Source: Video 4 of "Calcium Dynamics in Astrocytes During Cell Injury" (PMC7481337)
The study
The authors use a focused femtosecond laser to kill single astrocytes in culture (photolysis) and follow calcium and cell behaviour in the undamaged astrocytes nearby.

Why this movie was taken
It follows primary mouse astrocytes (GFAP-Cre Salsa6f) around the photolysis of a cell. Salsa6f joins GCaMP6f (green, brighter when calcium rises) to tdTomato (red, calcium-insensitive reference). Single panel, wide-field, 40x. The colours look like an intensity modulated display of the green/red ratio: hue runs from blue (low) through green and yellow to red (high), so they are not the raw channels; black areas have little or no fluorescence. No target mark, clock or scale bar is visible in the two frames seen. The frame interval is not stated for this file; the methods give about 2 s for short recordings and about 2 min for long ones.

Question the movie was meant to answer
Do the calcium signal and the shape of the surrounding astrocytes change after a cell is killed, and if so where and when?

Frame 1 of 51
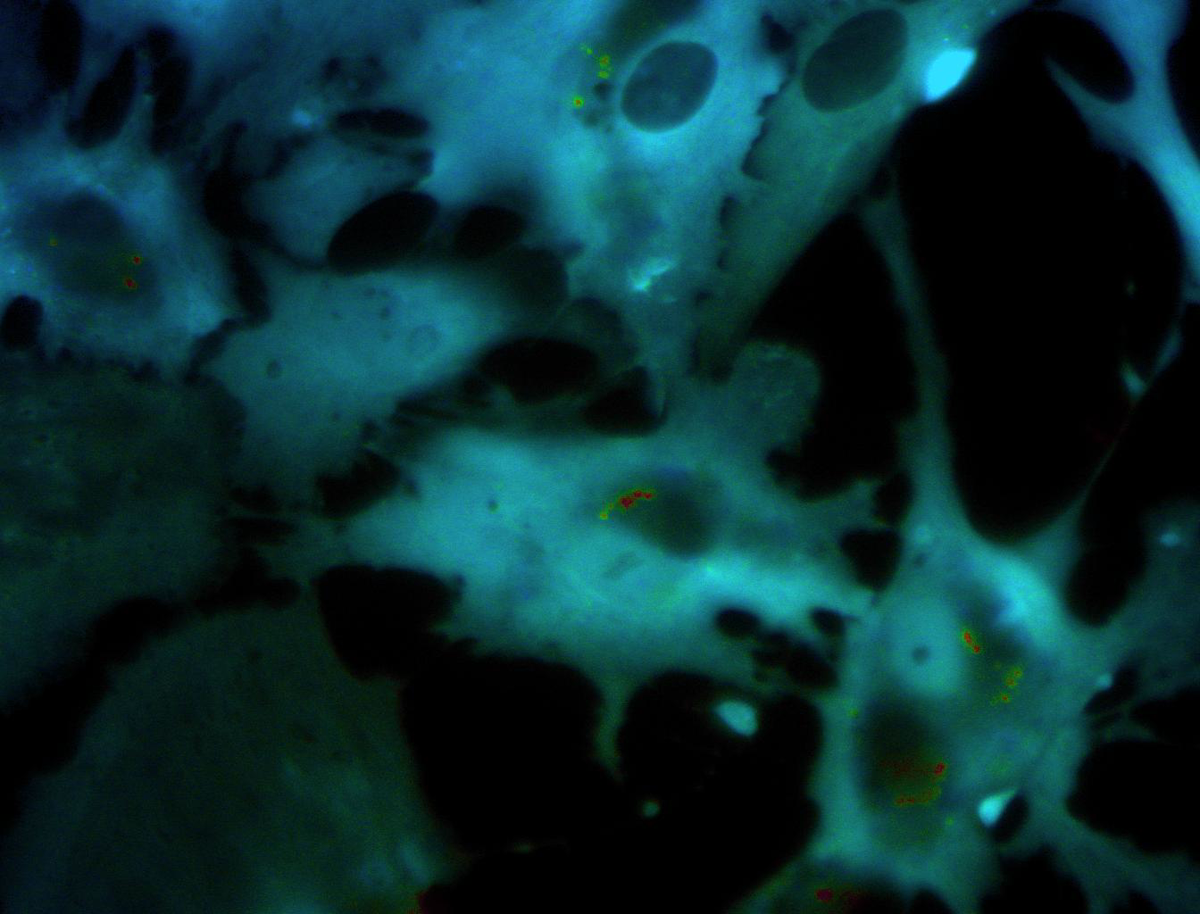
These are cultured mouse astrocytes, spread into a patchy, flat layer and joined by broad sheets and thin processes around cell-free gaps. Each expresses Salsa6f, whose GCaMP6f-to-tdTomato ratio reports calcium largely independently of cell thickness or expression. The probe is largely cytosolic, so several nuclei appear as dimmer ovals.

At rest, astrocytes keep cytosolic calcium low by pumping it out of the cell and into the ER. In other astrocyte work, a dying cell releases ATP, which acts on neighbours' purinergic receptors and triggers IP3-driven release from the ER; IP3 can also pass through gap junctions. Killing one cell tests whether such a signal reaches the others, and whether it alters their shape.

For now the layer looks quiet: the ratio is low to lower-middle across most cytoplasm, with no wave or hot cell. Brightness differences between cells probably reflect expression and thickness. High-ratio granules clustered beside several nuclei are probably lysosomes or autofluorescent deposits, where the ratio may not report cytosolic calcium. The central astrocyte is well spread, with a rounded lamella reaching into a gap, and fine strands and scalloped edges mark its neighbours' adhesions. No cell is obviously lysed, but one frame cannot establish whether the laser has already fired.

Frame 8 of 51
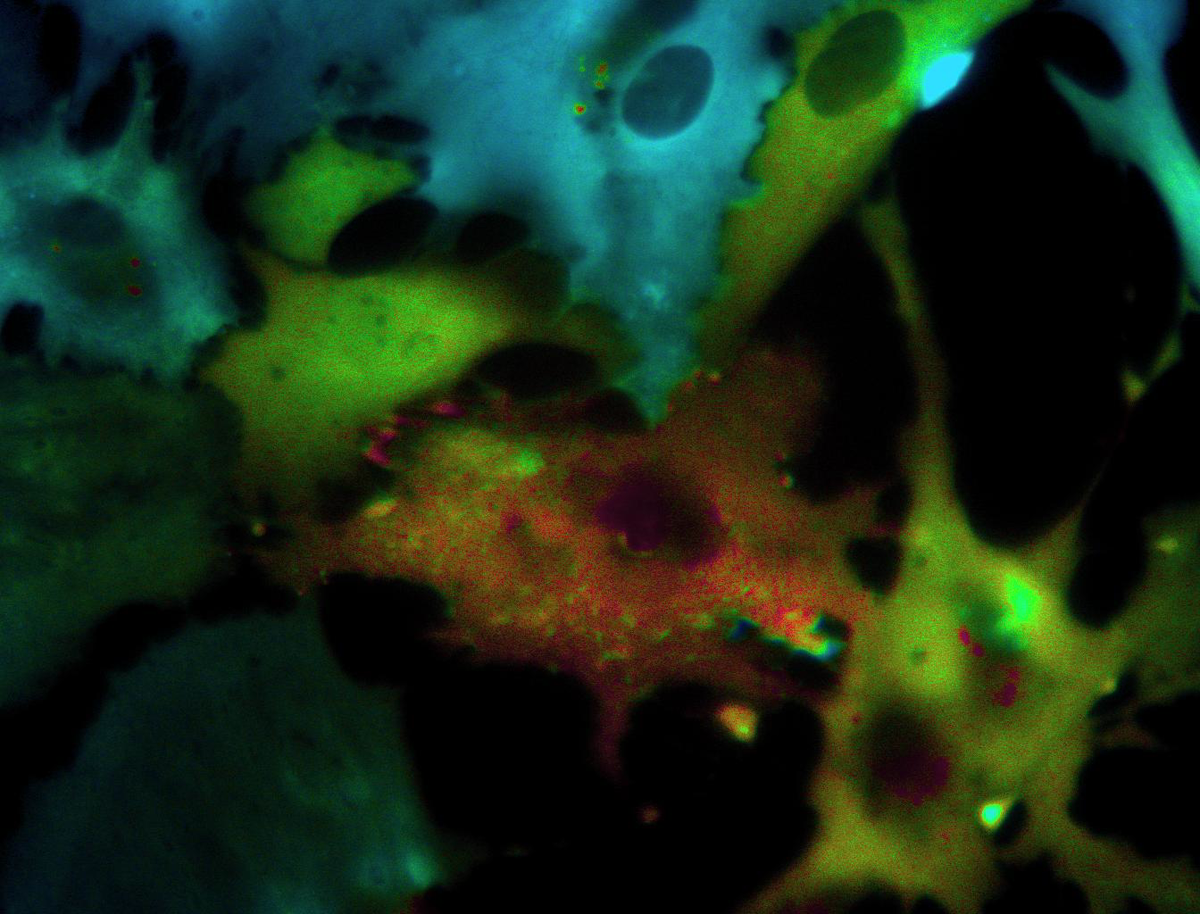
The central astrocyte is probably the one the laser killed, and its collapse comes with a calcium response across much of the layer. The baseline is not silent: the upper-left astrocyte has a brief, solitary rise at frame 5. At frame 7 calcium rises in the central cell, strongest away from its rounded lamella, but also across the lower-left astrocyte and in a thin process beside the large astrocyte above. The central cell still looks intact then, so this could be the laser's first effect or a shared spontaneous event. One frame later its ratio is far higher, but its cytoplasm has dimmed and turned granular and its perinuclear granules are no longer distinct. This fits a torn membrane letting calcium in and the probe out, although the ratio is less trustworthy in so dim a cell.

Only now do the astrocytes on either side, the elongated one above, the dim one at the left and a sharply bounded cell or process beyond the left flanking astrocyte go high, all still looking intact; the upper-left astrocyte rises weakly. In cultured astrocytes, gap junctions carry such signals nearby and ATP farther out (PMC5640625); either could act here. The large astrocyte directly above shows no cell-wide rise despite apparent contact, and the lower-left one is already back at baseline, so proximity alone does not decide who responds. No neighbour has clearly changed shape yet.

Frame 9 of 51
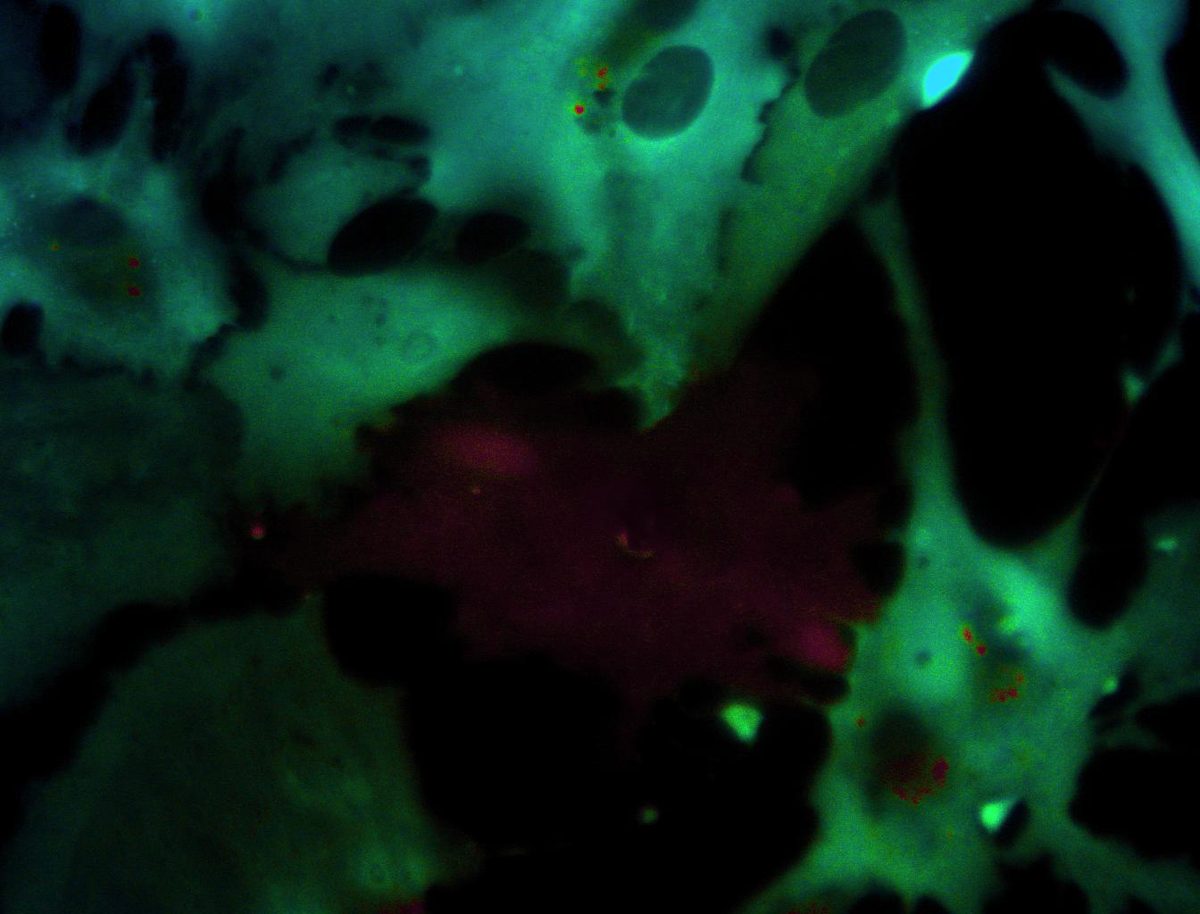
The central astrocyte has now lost most of its cytosol, which makes its death far more convincing. Its Salsa6f signal has almost gone within one frame, leaving a faint, high-ratio footprint with two residual patches and no clear nuclear outline. Salsa6f is a large protein, so losing it this fast suggests an extensive membrane breach rather than slow leakage through small pores. The faint residue no longer gives a dependable calcium reading.

The flanking neighbours do the opposite: they keep their signal while their ratio falls back almost to baseline, so their membranes probably stayed sealed and their pumps are returning calcium to the ER and outside. The elongated astrocyte above and the sharply bounded upper-left cell or process recover too, so the response lasted little more than one frame everywhere.

The large astrocyte directly above and the one at lower left look slightly higher, but so do all the other cells and the debris, so this is probably a display shift rather than a weak, delayed response. The surviving cells' edges remain in place, so the calcium transient has not yet been followed by visible retraction or spreading into the dead cell's territory.

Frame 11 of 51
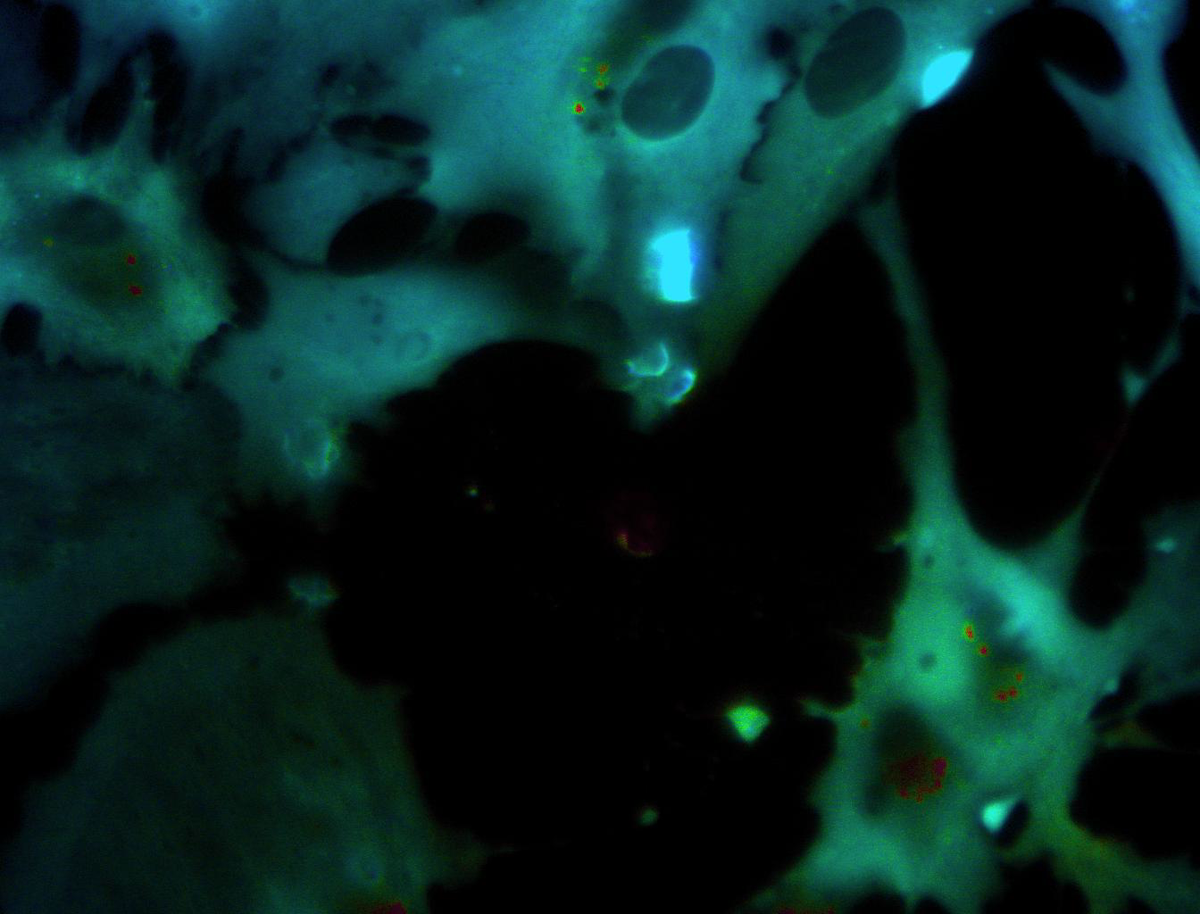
The astrocytes bordering the dead cell now rework their surface where they face it. The tip of the large astrocyte above, only faintly textured before, throws up branching folds that then resolve into curved, cup-like rims, while folds farther back on its neck become one very bright mass. Smaller cups form along the left flanking astrocyte and at the upper corner of the lower-left astrocyte. These are probably actin-driven ruffles or early phagocytic cups sampling debris; blebbing is less likely given their curved rims. Their low ratio with strong signal suggests thick, folded cytoplasm rather than a local calcium rise.

The flanking neighbours' calcium has settled, so their ruffling follows the peak. The large astrocyte above ruffles most although it showed no clear cell-wide rise, so a large calcium peak in the same cell may not be needed. The upper-left astrocyte rises across its cytoplasm, more strongly than during the injury response, and a lower process of the right-hand neighbour rises too, suggesting delayed spread or independent activity.

The dead cell has lost its remaining cytosolic signal, leaving only a faint rounded remnant, possibly its nucleus. Neighbours have not filled the vacated area.

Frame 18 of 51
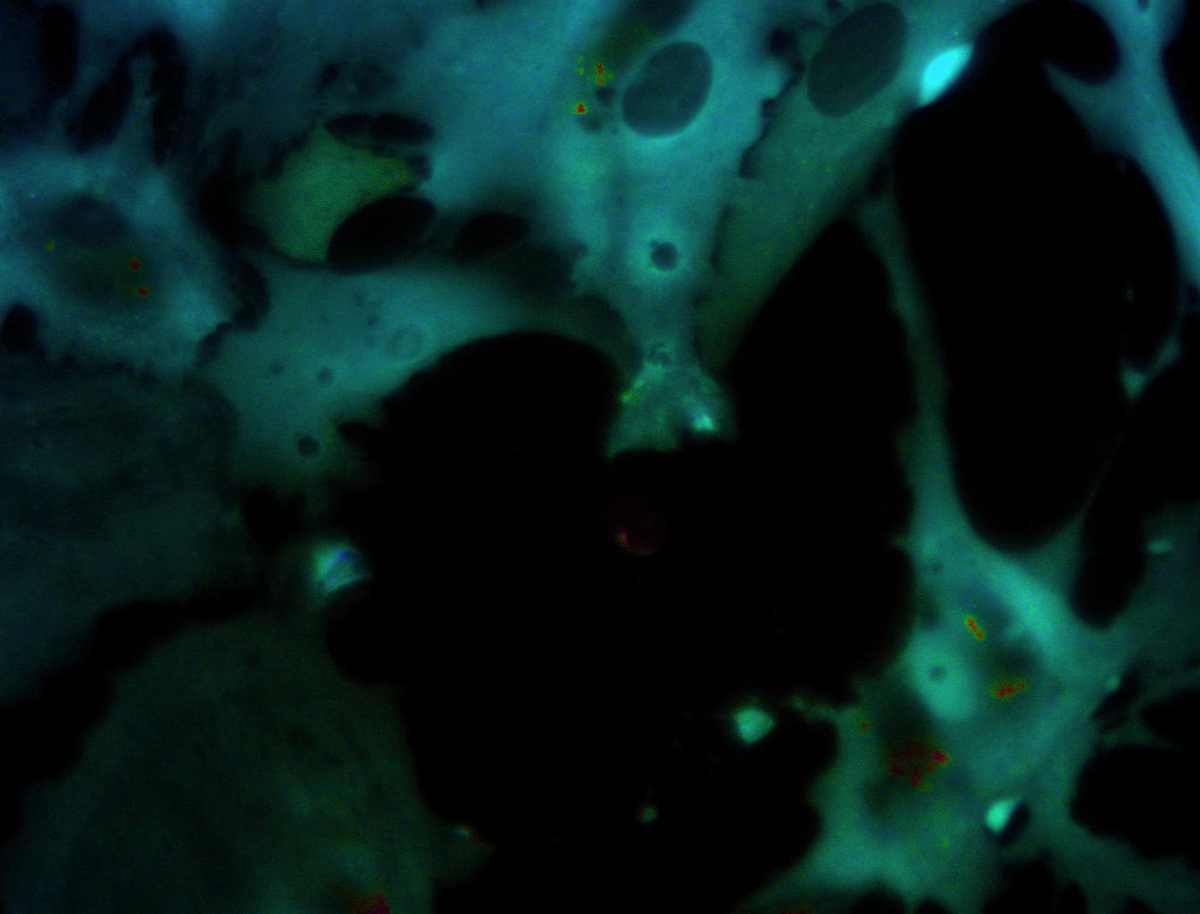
The astrocytes' ruffles now appear to close into large vacuoles, while the tip of the astrocyte above spreads into the dead cell's territory, roughly tripling its area there. On that astrocyte's neck, the bright mass opens into a ring around a dark vacuole; the surrounding cytoplasm then thins, and a smaller vacuole comes to touch it. The left flanking astrocyte makes a similar ring that settles into a dark vacuole, then a second, smaller one. A cell at the upper right, far from the dead cell, also folds and forms a vacuole, so contact with the corpse is not required; a diffusible cue or unrelated ruffling could explain it. These voids exclude cytosolic Salsa6f, so they are probably macropinosomes filled with fluid, or phagosomes whose cargo carries no probe. In other cells such closure takes minutes, favouring the longer frame interval.

The tip of the astrocyte above fans out toward the faint remnant, which remains outside it, probably by actin-driven protrusion. The lower-left astrocyte's corner opens into a broad, angular ruffle. Most of the gap stays open.

The upper-left astrocyte's rise has subsided. The right-hand astrocyte rises briefly at frame 17, and the sharply bounded upper-left cell or process rises again at frame 18, each without adjoining cytoplasm joining. Brief colour shifts shared by the whole layer are probably display changes, not calcium waves.

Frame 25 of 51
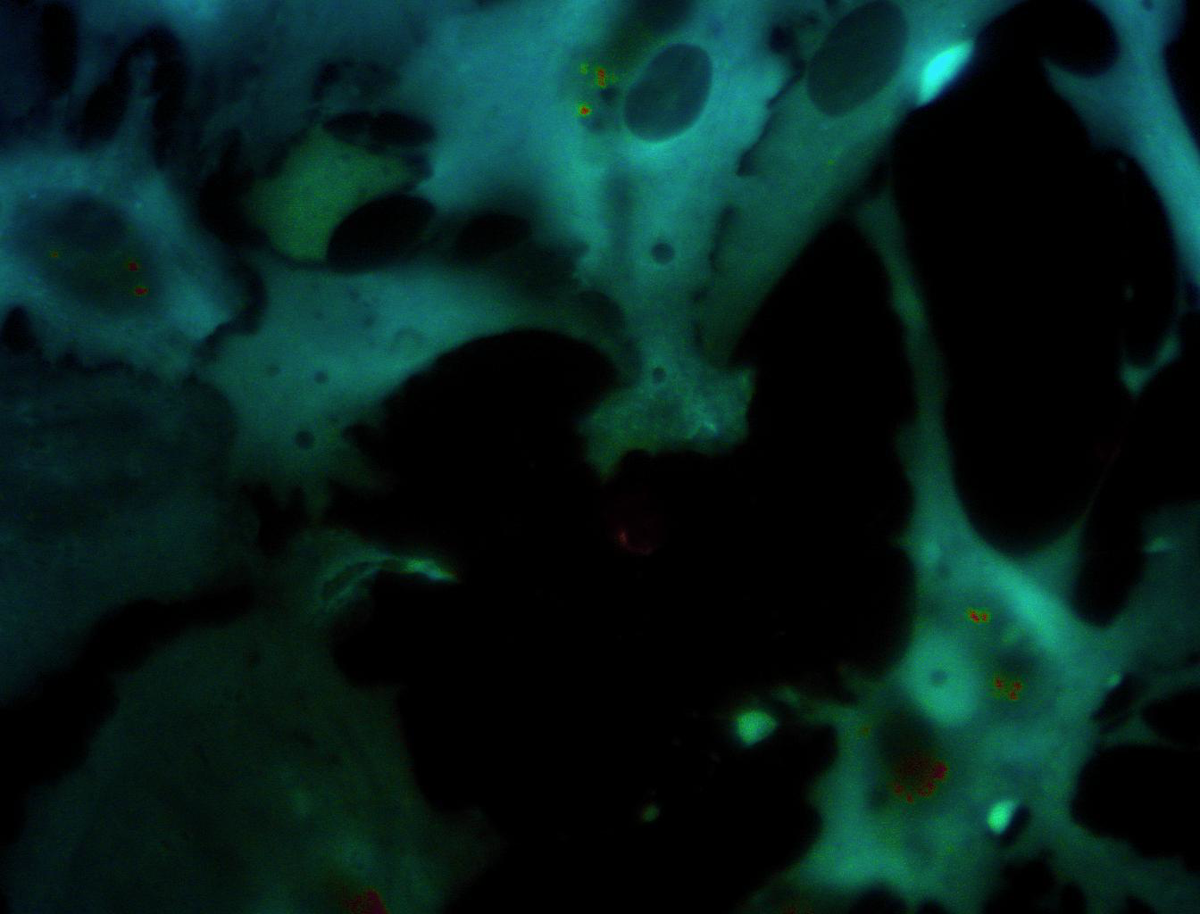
The astrocytes beside the dead cell have moved from ruffling to advancing their edges. The tip of the large astrocyte above broadens sideways into a thin, textured lamella, gaining nearly half its area again, and its bright fold flattens as it spreads. One corner extends close to the remnant but does not enclose it. The lower-left astrocyte's folded corner opens and sends a slender process into the gap, mostly between frames 22 and 25. Actin assembly probably drives both, directed by debris, soluble cues or simply free space. High-ratio flecks at these moving edges may be channel mismatch rather than local calcium.

In the upper astrocyte, a vacuole at the base of the spreading tip briefly enlarges, then rounds and shrinks, while the larger one in the neck also contracts. This fits macropinosomes losing fluid, although cargo-containing phagosomes remain possible.

The lower-left astrocyte becomes active: its gap-facing end rises at frame 19, and most of the cell rises over frames 23–24, as its process extends. One coincidence cannot show that calcium drives protrusion, and the spreading lamella above has no comparable rise. The sharply bounded upper-left cell or process falls to a low ratio, then rises again at frame 25. Neither cell's neighbours join in, which favours separate, probably ER-driven events over a delayed wave.

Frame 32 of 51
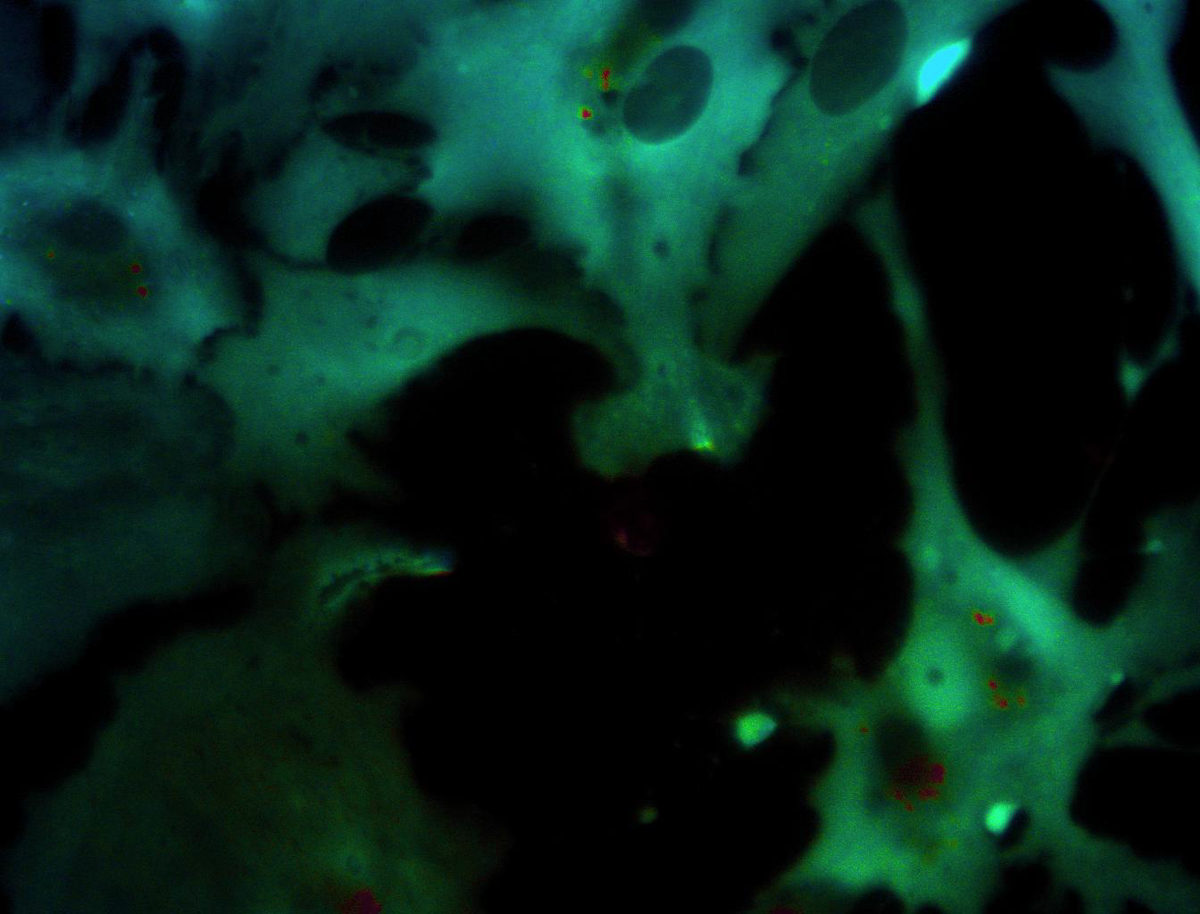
The large astrocyte above the dead cell is consolidating its advance while its internal vacuoles are processed. Its lamella widens on both sides and its leading edge becomes smoother, but net movement toward the remnant is small and the remnant is still not enclosed. A bright ridge persists at the front, probably a ruffle or thickened fold; its brief high-ratio tip may be channel mismatch as it moves. The lower-left astrocyte's process slips back slightly, then regains its length as its open fold narrows into a serrated ridge, so protrusion and retraction are nearly balanced. The right-hand astrocyte extends a thin lamella into its side of the gap.

The vacuole at the base of the upper astrocyte's lamella fades almost completely and the larger one in the neck roughly halves in area, as do those in the left flanking astrocyte. This strengthens the macropinosome reading: macrophage macropinosomes shrink over about ten minutes as they lose salt and water (PMC9203271).

The sharply bounded upper-left cell or process drops promptly to low calcium and stays there. The lower-left astrocyte shows a strong rise confined to its gap-facing end at frame 26 and a weaker, broader one at frame 32; the right-hand astrocyte rises faintly at frame 29. No wave follows, so these remain separate events.

